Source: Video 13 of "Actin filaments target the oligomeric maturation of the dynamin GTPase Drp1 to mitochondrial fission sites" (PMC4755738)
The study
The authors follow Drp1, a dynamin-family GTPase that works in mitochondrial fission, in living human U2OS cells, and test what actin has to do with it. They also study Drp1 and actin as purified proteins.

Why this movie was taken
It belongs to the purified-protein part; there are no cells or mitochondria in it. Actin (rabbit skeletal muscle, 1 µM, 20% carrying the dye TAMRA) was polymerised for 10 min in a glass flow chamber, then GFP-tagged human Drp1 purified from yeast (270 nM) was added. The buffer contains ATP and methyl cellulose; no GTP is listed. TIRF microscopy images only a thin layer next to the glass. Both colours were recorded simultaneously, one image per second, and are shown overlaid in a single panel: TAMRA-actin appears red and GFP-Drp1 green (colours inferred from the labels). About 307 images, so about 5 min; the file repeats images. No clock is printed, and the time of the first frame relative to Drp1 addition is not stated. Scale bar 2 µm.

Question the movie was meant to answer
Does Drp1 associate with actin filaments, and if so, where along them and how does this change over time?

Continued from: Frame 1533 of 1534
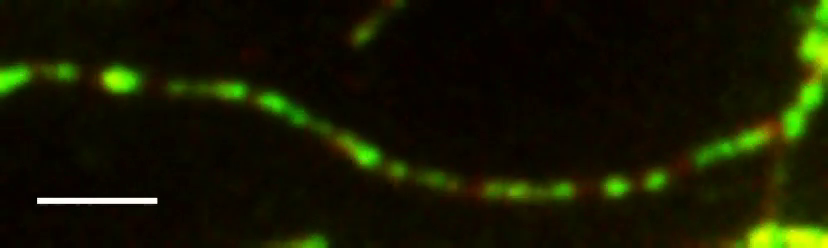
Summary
Purified Drp1, a dynamin-family GTPase, binds preformed actin filaments directly here and assembles on them as oligomers that keep changing. During the first 38 s GFP-Drp1 touched the long filament or thin bundle only briefly (a clear spot at 16–17 s), with focus too soft for weak binding to be excluded. Weak spots were visible from about 40 s, when focus sharpened. Single sites then brightened and faded (about 88–141 s) while the number of occupied sites grew. Readily visible GFP covered about 5% of the filament at 103 s, 27% at 179 s, 40% at 199 s, 60% at 244 s and 84% at 306 s. Some oligomers moved: one cluster shifted about 1 µm along the filament between 154 and 178 s while the TAMRA pattern stayed still. Others kept their places, above all a cluster near the far end, bright from about 163 s to the end. Clusters also condensed, split, joined and vanished within seconds on actin that stayed intact. Without listed GTP, this turnover probably reflects reversible binding and self-assembly.

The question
Yes, Drp1 associates with actin filaments. It binds at many sites along the length, as spots and short stretches separated by barer actin, and not as an even coat. Occupancy rises from none detectable (frame 1), through scattered clusters (897) and larger ones (1221, 1373), to widespread but discontinuous coverage (1533). Individual sites gain and lose Drp1 throughout.

The movie answers association and its time course clearly for this filament, but location only partly. Filament polarity is unknown, single filaments and thin bundles cannot be told apart, and a preference for overlaps is unproven: only the far-end cluster clearly sits on TAMRA-rich actin. Without a GFP-only control, the movie also cannot exclude a contribution from the tag, and in other work GFP-tagged Drp1 oligomerises abnormally and forms unusually stable assemblies (PMC7479153).

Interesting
1. The far-end cluster persists for over two minutes. TAMRA there was about twice that of its neighbours before Drp1 bound, and rose more than twofold as the cluster grew, more than bleed-through seen at other sites explains. A captured short filament or local bundle is therefore likely, an aggregate less so. In another movie of this study at the same Drp1 concentration, a neighbouring filament zips onto a decorated one, and the yeast dynamin Vps1 binds and bundles actin (PMC4386032). Yet several other sites here last over a minute without such excess actin. FRAP would show whether their subunits exchange; electron microscopy could show the structure.

2. Spots move along still actin, by up to about 1 µm in some tens of seconds, while others stay within about 0.1 µm. I am fairly sure of the movement at 100–186 s, when spots were sparse, but not of the mechanism: one-dimensional diffusion and repeated unbinding with rebinding close by would look alike. Faster imaging, single-molecule labelling, washing out free Drp1, adding GTP or using assembly-defective mutants would help.

3. The filament's sideways jitter falls from about 0.05 µm per second at 41–100 s to about 0.02 µm after 231 s, as Drp1 accumulates. Drp1 might stiffen actin or tether it to glass, but nonspecific sticking and better tracking of a brighter filament are equally plausible; confidence is low. Measuring bending with and without Drp1, on differently passivated glass, would test this.

